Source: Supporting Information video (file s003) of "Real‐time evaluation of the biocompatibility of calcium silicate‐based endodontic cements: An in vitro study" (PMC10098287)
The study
The authors culture primary human periodontal ligament cells, taken from healthy extracted third molars, in medium conditioned for 3 days by set disks of one of seven endodontic sealer or repair cements, or in unexposed control medium. They follow cell proliferation, viability and morphology live for 5 days.

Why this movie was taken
It is one of four supporting files; the text describes video files of these cells cultured with the cements in real time. Neither caption nor frames name the treatment, so which cement (or possibly the control) is shown is unsure. Single panel, one field of a 96-well plate, IncuCyte S3, 10x objective. Cells appear in grey transmitted light; the paper does not say what the green marks report (possibly cells scored as dead in the viability analysis, unconfirmed). One image every 3 h; printed clock 0 to 5 days. Scale bar 400 µm; field 1.75 x 1.29 mm.

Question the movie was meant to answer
How do the number, viability and shape of the cells behave over 5 days in this culture condition?

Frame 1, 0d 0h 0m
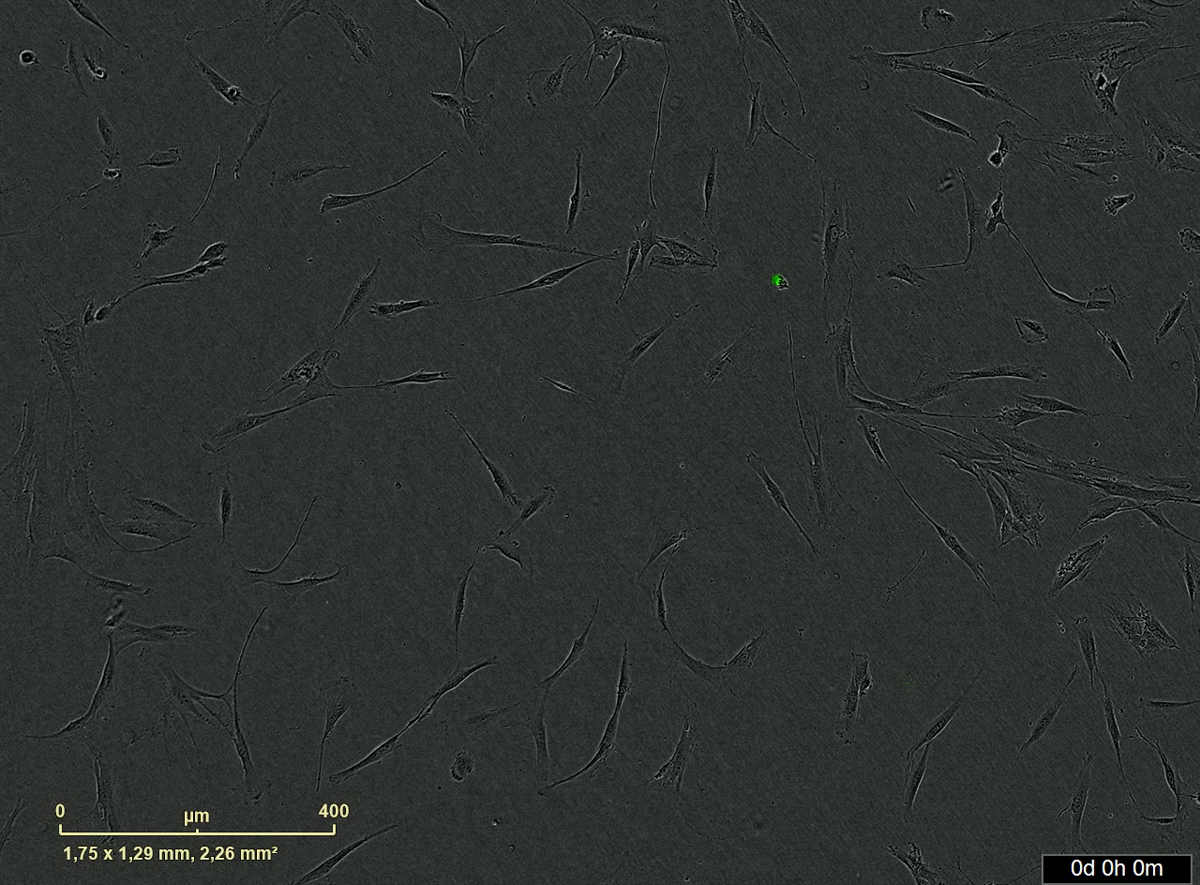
Periodontal ligament cells are the fibroblast-like cells that, in the tooth socket, build and remodel the collagen fibres tying root to bone, and some of them are progenitors able to contribute to repair. They depend on adhesion: integrins grip the matrix, actin cables pull against those grips, and this tension stretches the cell into a spindle and supports survival and division. Set calcium silicate cements are known from other work to release calcium and hydroxide ions, and some sealers also release organic components, so conditioned medium could favour growth or injure the cells. The experiment asks which happens here, though the treatment in this well is not identified.

At the start the population is sparse, attached and mostly healthy-looking. Most cells are spread into spindles with long, thin processes, and several broader, flatter cells lie among them. Some already align in bundles where they touch, but wide bare areas leave ample room for migration and division. A few cells are compact or rounded and bright-edged, which could mean incomplete spreading, mitosis or injury. Only one small, shrunken body clearly carries the fluorescent mark; if that signal scores death, as is possible but unconfirmed, there is little death at baseline.

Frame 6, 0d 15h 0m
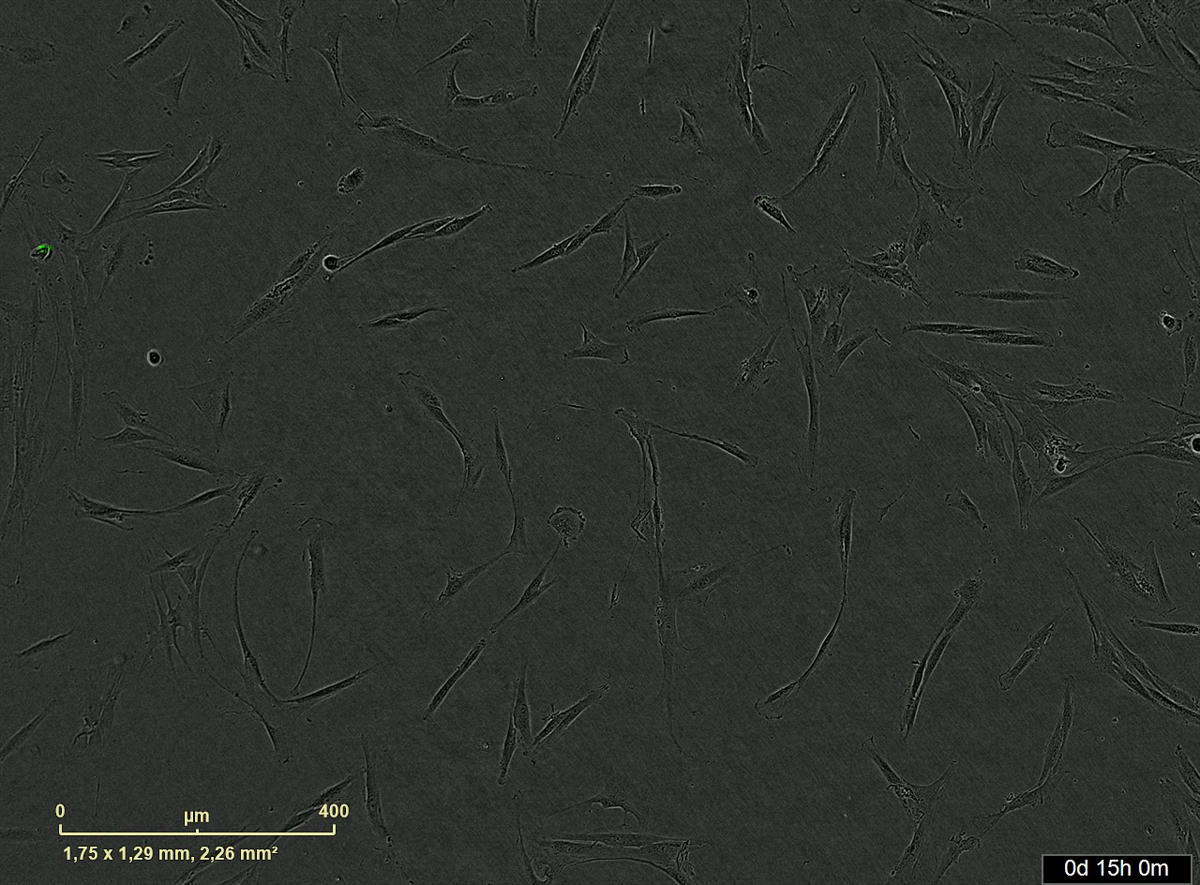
The cells are both migrating and dividing in this conditioned medium, so early on it does not stop either process. At 3 h several cells appear as bright, rounded pairs. In the aligned group to the right of centre, one such pair is followed by two slender cells lying side by side, which then stay stretched and parallel. That sequence fits mitosis: a cell loosens its adhesions, rounds, splits, and the daughters re-grip the matrix and spread. The population looks only slightly denser.

Neighbours keep rearranging, extending and retracting processes as actin-driven protrusion and contraction move them; the common displacement near 15 h, about 110 µm, is a shift of the field, so some cells leave view and others enter without any migration. Most remain well-spread spindles.

One cell near the right edge stays round from 6 h onward, too long for ordinary mitosis, so it is probably arrested, injured or poorly attached. The original mark faded and another appeared among the left-hand cells by 9 h, so marked cells remain rare, with no sign of widespread death if the mark reports it.

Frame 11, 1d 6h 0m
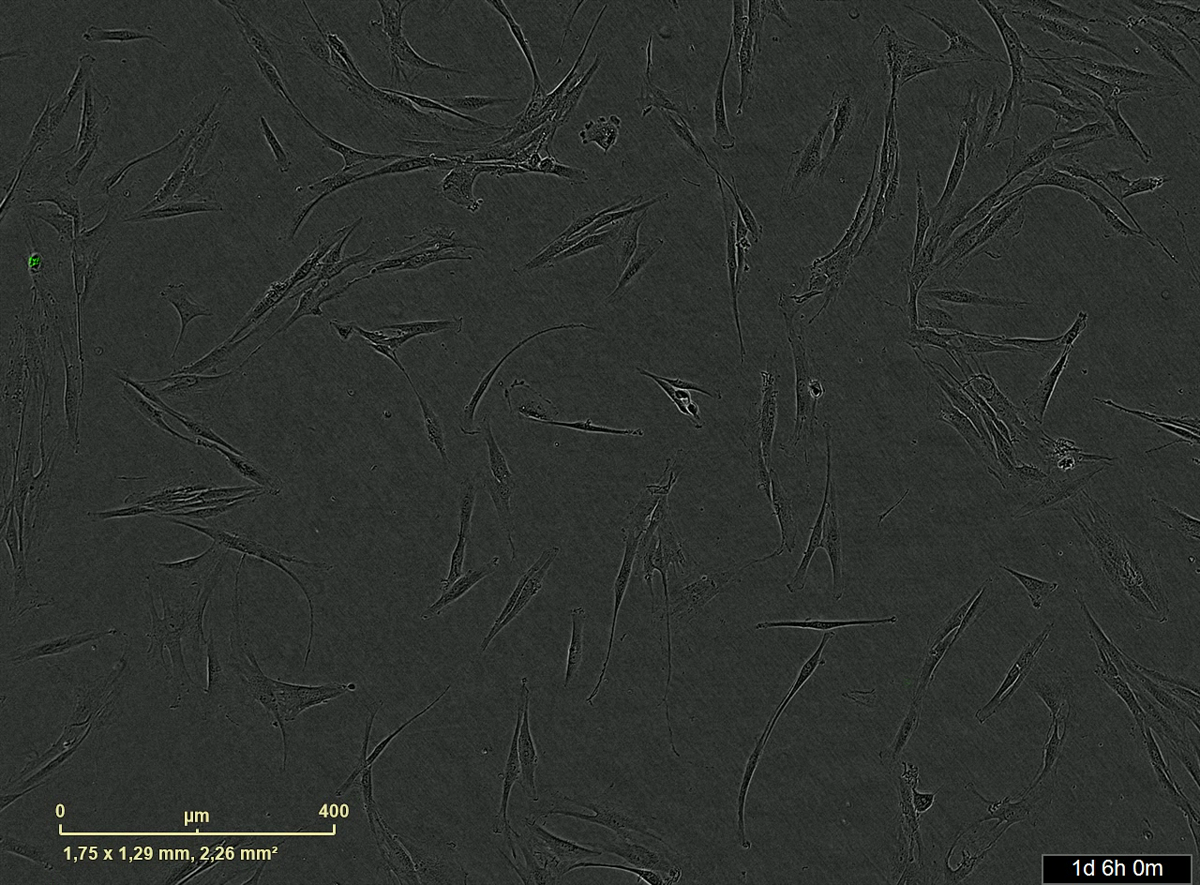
The periodontal ligament cells are organising: many scattered spindles are joining parallel streams, most clearly in the upper centre, where cells converge into an arc by 1d 3h to 1d 6h, and at upper right. Fibroblasts are known to align on contact, as protrusion is limited against a neighbour and continues along it; aligned contraction and newly laid matrix probably reinforce this, echoing the ordered fibres of the ligament.

Growth continues modestly, leaving wide gaps. The round cell attached to the left-centre bundle at 15 h is gone by 18 h, and that bundle later holds more slender cells, consistent with division. The persistently round cell at the right edge disappears from view by 21 h, so its fate is unknown.

One marked body remains nearly fixed at the left. A bright, granular clump in the right-hand aligned group also persists, unmarked; it is probably damaged material, so the mark may not count every compromised cell. Most cells remain stretched, with no sign of widespread toxicity.

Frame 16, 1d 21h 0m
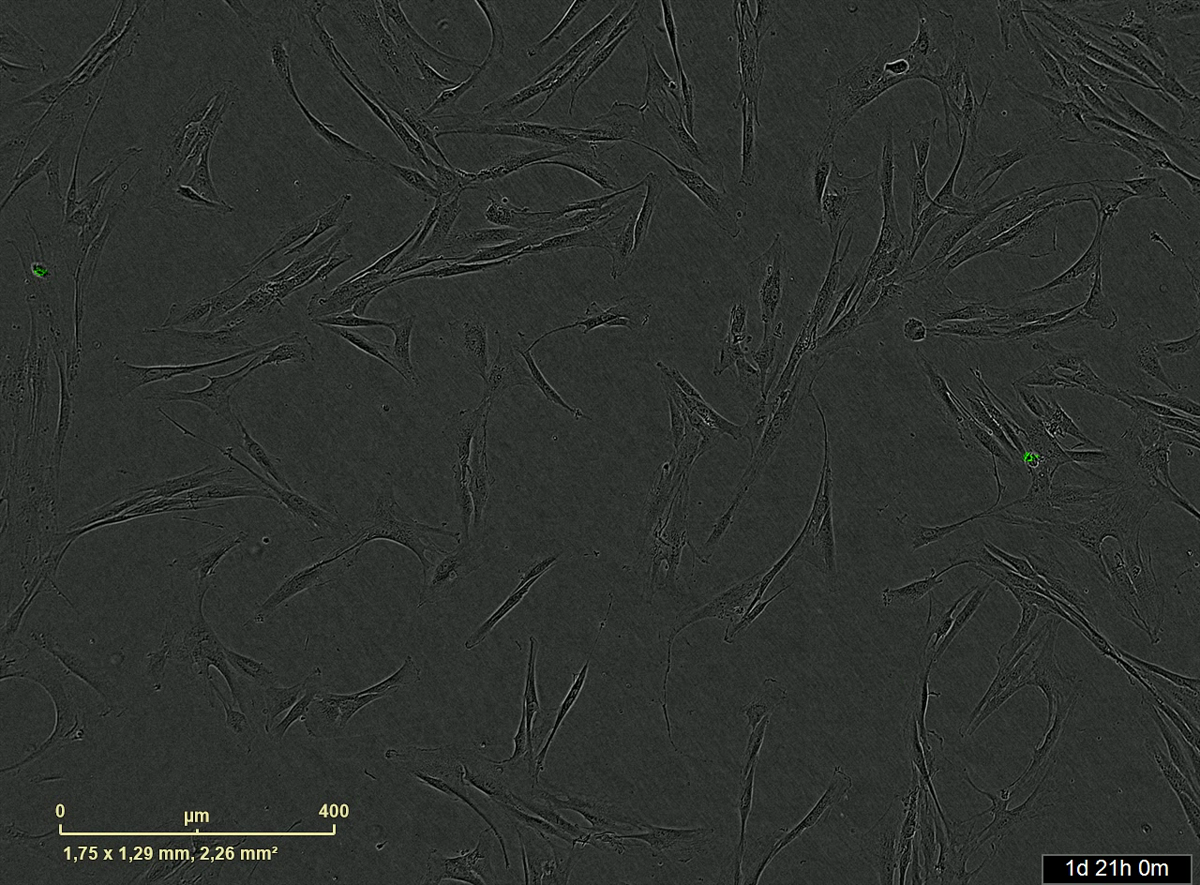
The periodontal ligament cells are still dividing and are now linking their separate streams into a branched network. The compact bright pair in the centre at 1d 6h becomes two slender, diverging cells by 1d 12h. A rounded pair low in the centre at 1d 18h is replaced by spread cells by 1d 21h. Both fit mitosis followed by re-adhesion within hours, so the medium still permits division. Other cells are rounded at 1d 21h, with outcomes unknown.

Right of centre, migrating cells progressively join end to end into a long diagonal stream, while the upper-centre arc meets the bundle below it. Contact guidance and shared tension probably stabilise these links. Wide gaps remain, so growth is still modest.

The granular clump in the right-hand group gains the mark at 1d 9h and keeps it. My earlier suggestion that the mark might miss it needs revising: a compact, bright body has sat at this spot since about 6 h, so labelling came roughly a day after compaction, as late membrane failure could explain if the mark reports death. Adjacent cells stay spread, so damage appears local.

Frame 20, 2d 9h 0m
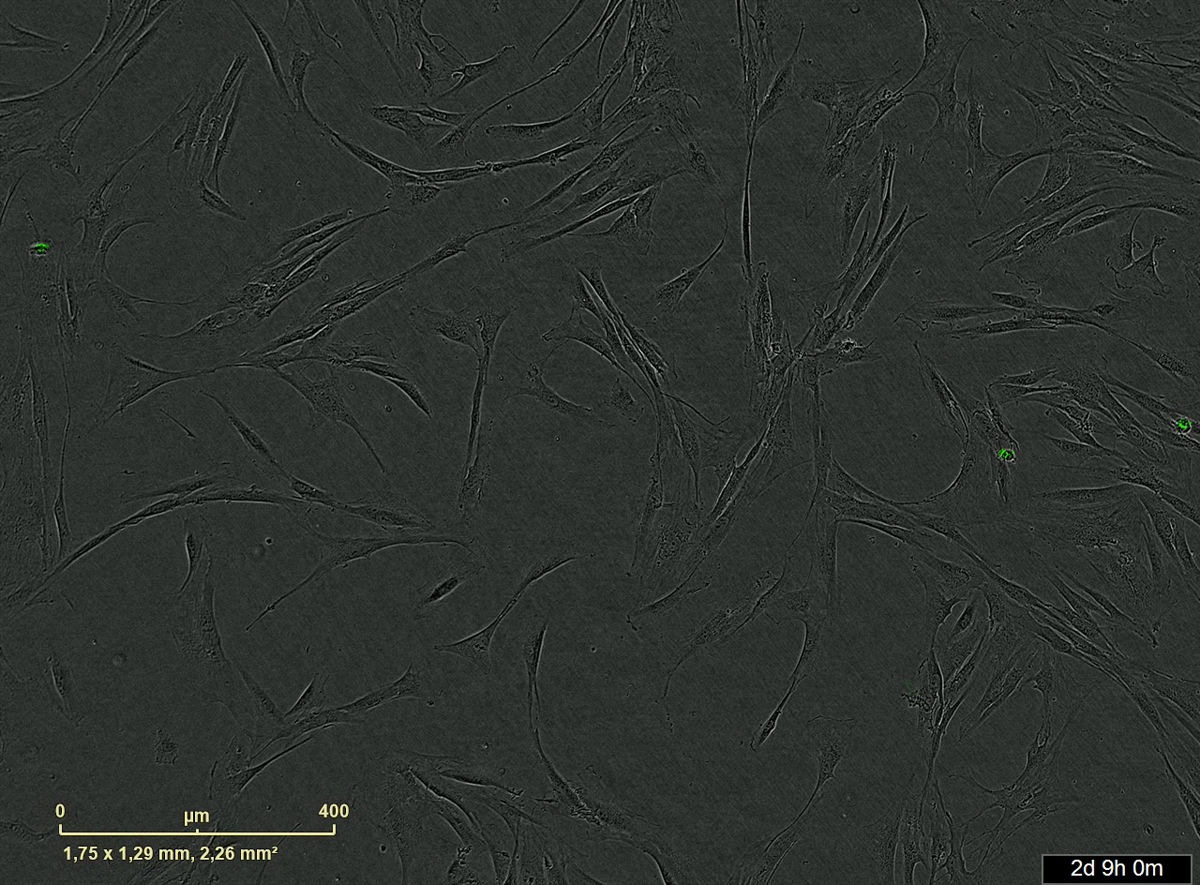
The periodontal ligament cells are still proliferating slowly while their contacts and tension reshape the network. In the nearly bare centre, a cell rounds at 2d 0h; a compact, parallel group of slender cells then appears there by 2d 6h and lengthens by 2d 9h. Division followed by re-spreading probably contributes, but the group seems too large to come from one mitosis, so migration must add to it. Around the gap right of centre, thin cells link two streams into a smooth concave arc between 2d 6h and 2d 9h, the shape expected of cells pulling between distant anchor points.

At the diagonal stream's junction, a cell is compact and ruffled at 2d 6h; by 2d 9h a similar unmarked body lies about 85 µm away, against the stream, and is probably the same cell drawn in. Division, contraction or early injury are all possible. A third marked body appears at the right edge by 2d 3h, perhaps newly labelled or brought into view. The two older marks persist and neighbouring cells stay stretched, so any death remains scattered.

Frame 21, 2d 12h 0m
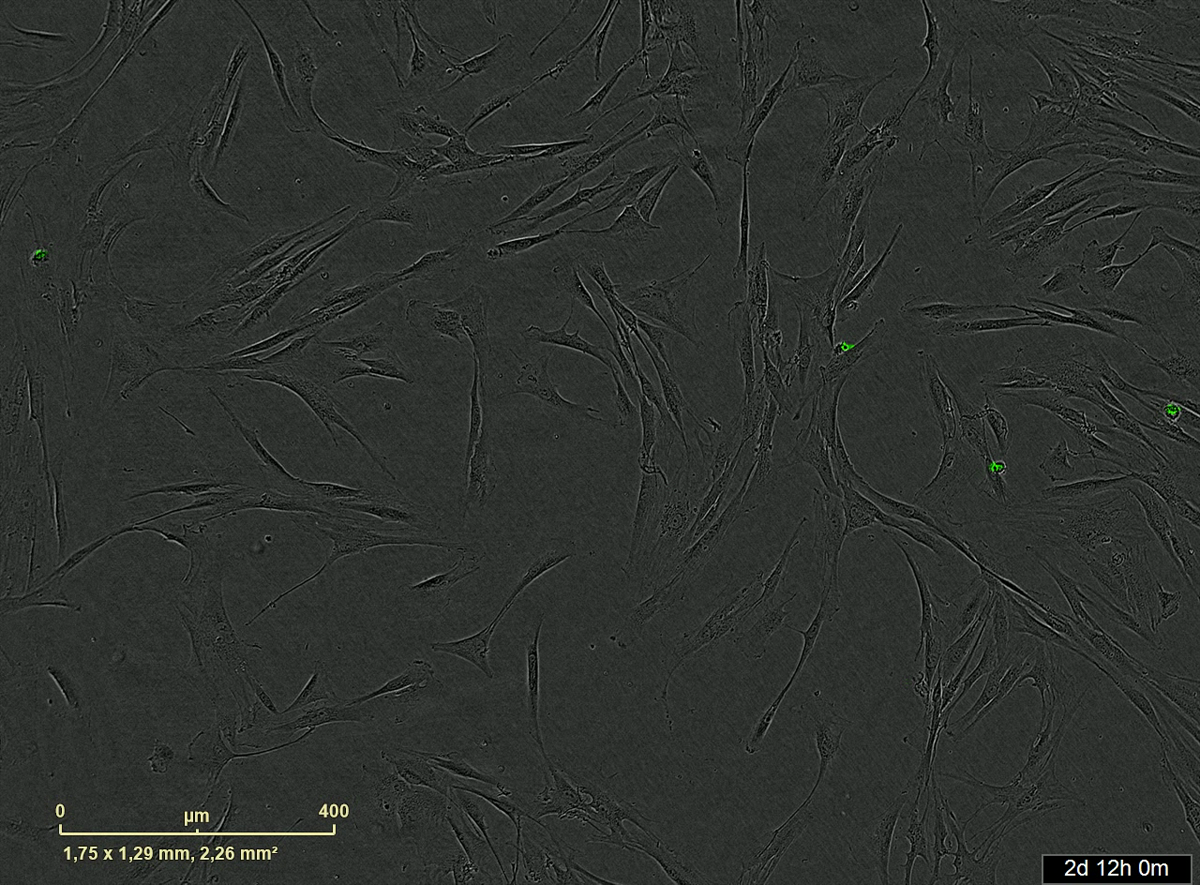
The network of periodontal ligament cells is remodelling, with some links giving way as others strengthen. The thin bridge around the gap right of centre has parted: the right-hand cell now ends in a broad, faint margin short of the diagonal stream, while cells on the other side form a thicker, continuous curve from the upright stream into the diagonal one. The stream between the left-centre and upper-centre groups has also opened. Probably contraction or migration overcame weak adhesions, so these bridges were temporary and tension is being redistributed.

The compact, ruffled cell at the junction has gained the mark, at least 3 h and probably about 6 h after a compact cell was first seen nearby. This weakens the division reading and favours injury, with late membrane failure if the mark reports death. A spread cell beside it stays unmarked and attached. The three older marks persist, so four are now visible, still few among many stretched cells. Density changes little over these 3 h.

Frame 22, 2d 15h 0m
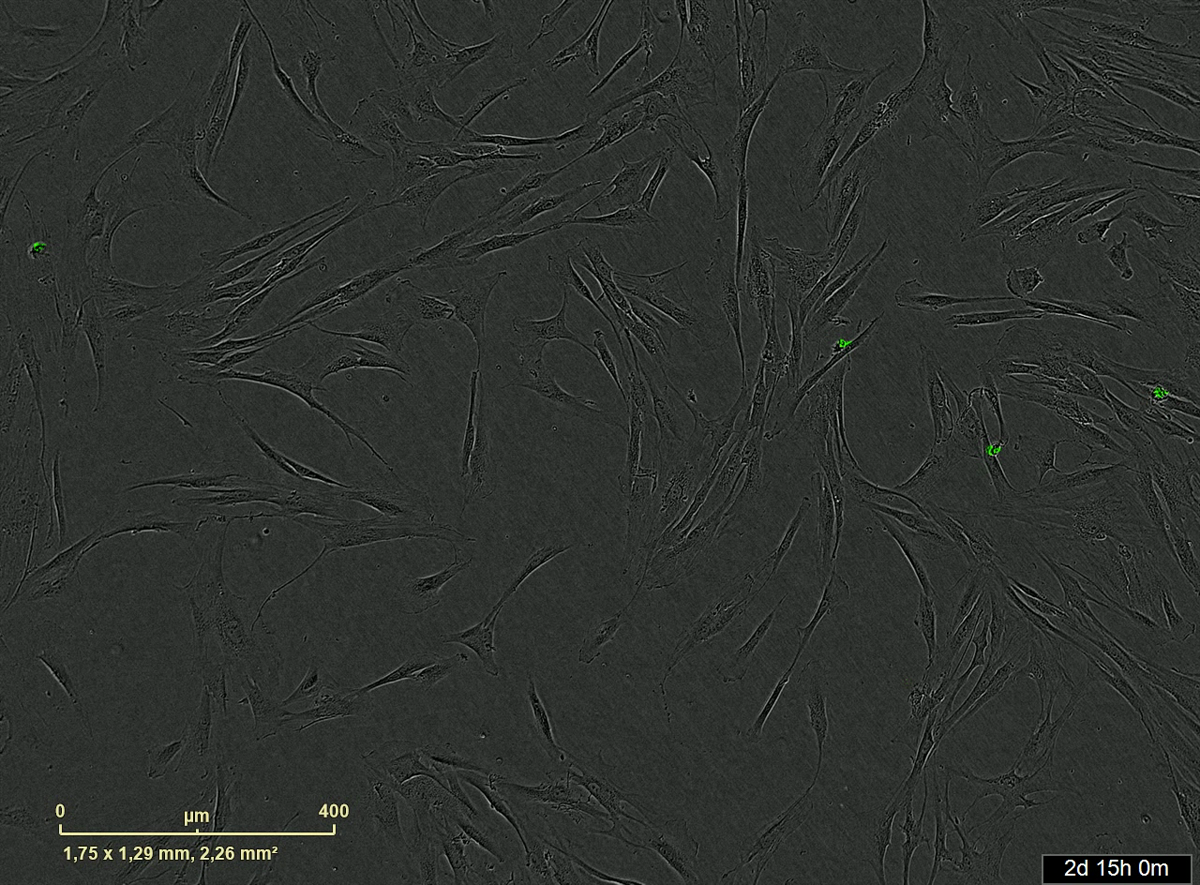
The periodontal ligament cells are re-forming contacts that had just opened, so these links are dynamic attachments rather than permanent joints. The cell to the right of the central-right gap again reaches the diagonal stream and closes the concave arc, while cells along the left-centre and upper-centre groups again form a nearly continuous stream. Renewed protrusion and contact guidance probably rebuilt both. My earlier suggestion that the diagonal junction was strengthening needs tempering, because its thick curve has now loosened into more separate cells.

Beside the marked body at that junction, a slender unmarked cell has lengthened, so nearby damage has not prevented spreading. Below the upper-right bundle, two cells are now compact, one with a broad ruffled margin touching the slender pair. Probably they retracted processes while moving, but preparation for division or early injury is possible.

The same four marks persist with no new one, and overall density changes little.

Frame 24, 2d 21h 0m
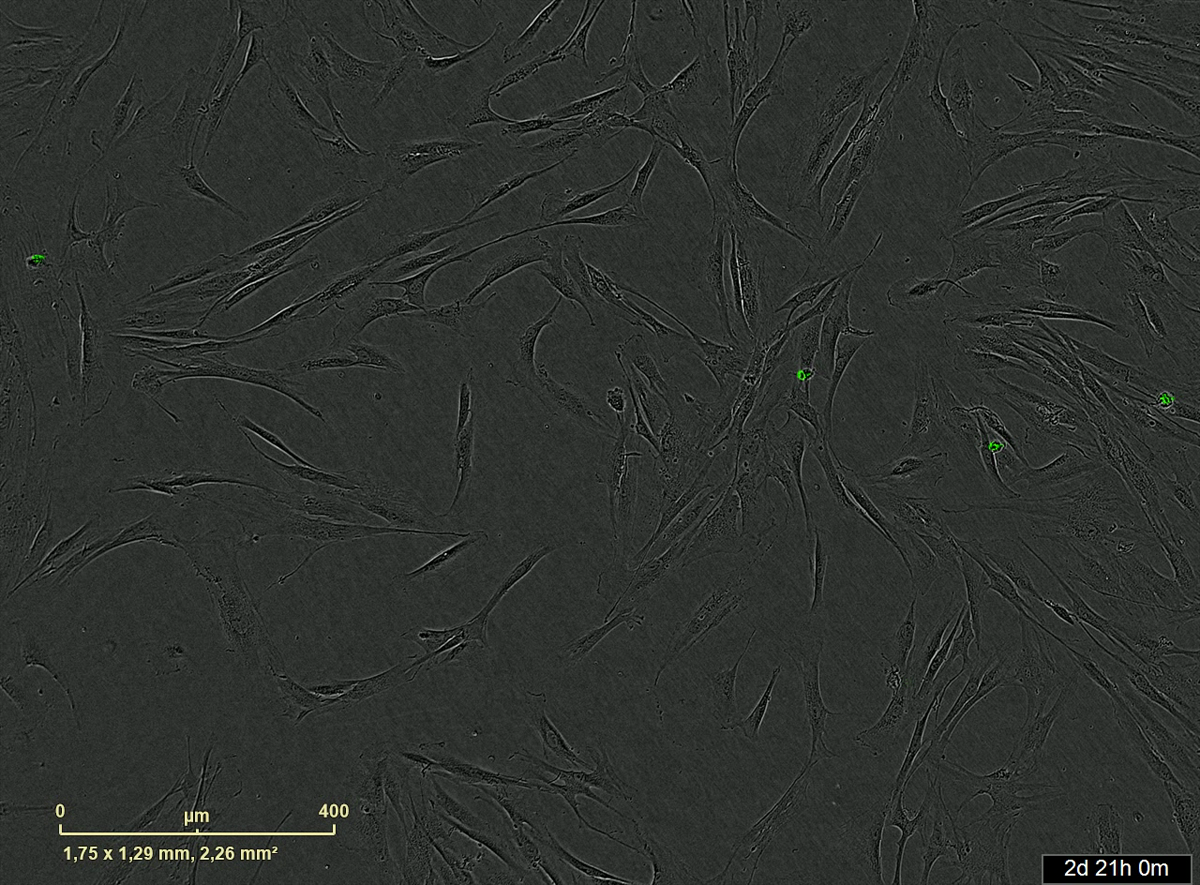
The periodontal ligament cells keep trading contacts, and the links differ in durability. The rejoined left-centre stream has held for 6 h, but the concave arc has failed again: its right-hand cell lets go by 2d 18h and is short and withdrawn by 2d 21h. Probably contraction overcame its weak, single-cell adhesion, whereas the stream shares its load among several cells.

Below the upper-right bundle, the compact cells give way by 2d 18h to flatter, more extended cells, one with a broad ruffled front at 2d 21h. This favours temporary retraction during migration over injury, though division is not excluded.

The marked body at the junction shifts about 70 µm toward the central stream, mostly by 2d 18h, while the other three barely move. Living neighbours probably drag it as they rearrange.

No fifth mark appears. However, a granular, unmarked clump in the right-hand group persists from 2d 18h, and a compact body is visible in the centre at 2d 21h. Either could be early injury, given the earlier labelling delays. Density changes little.

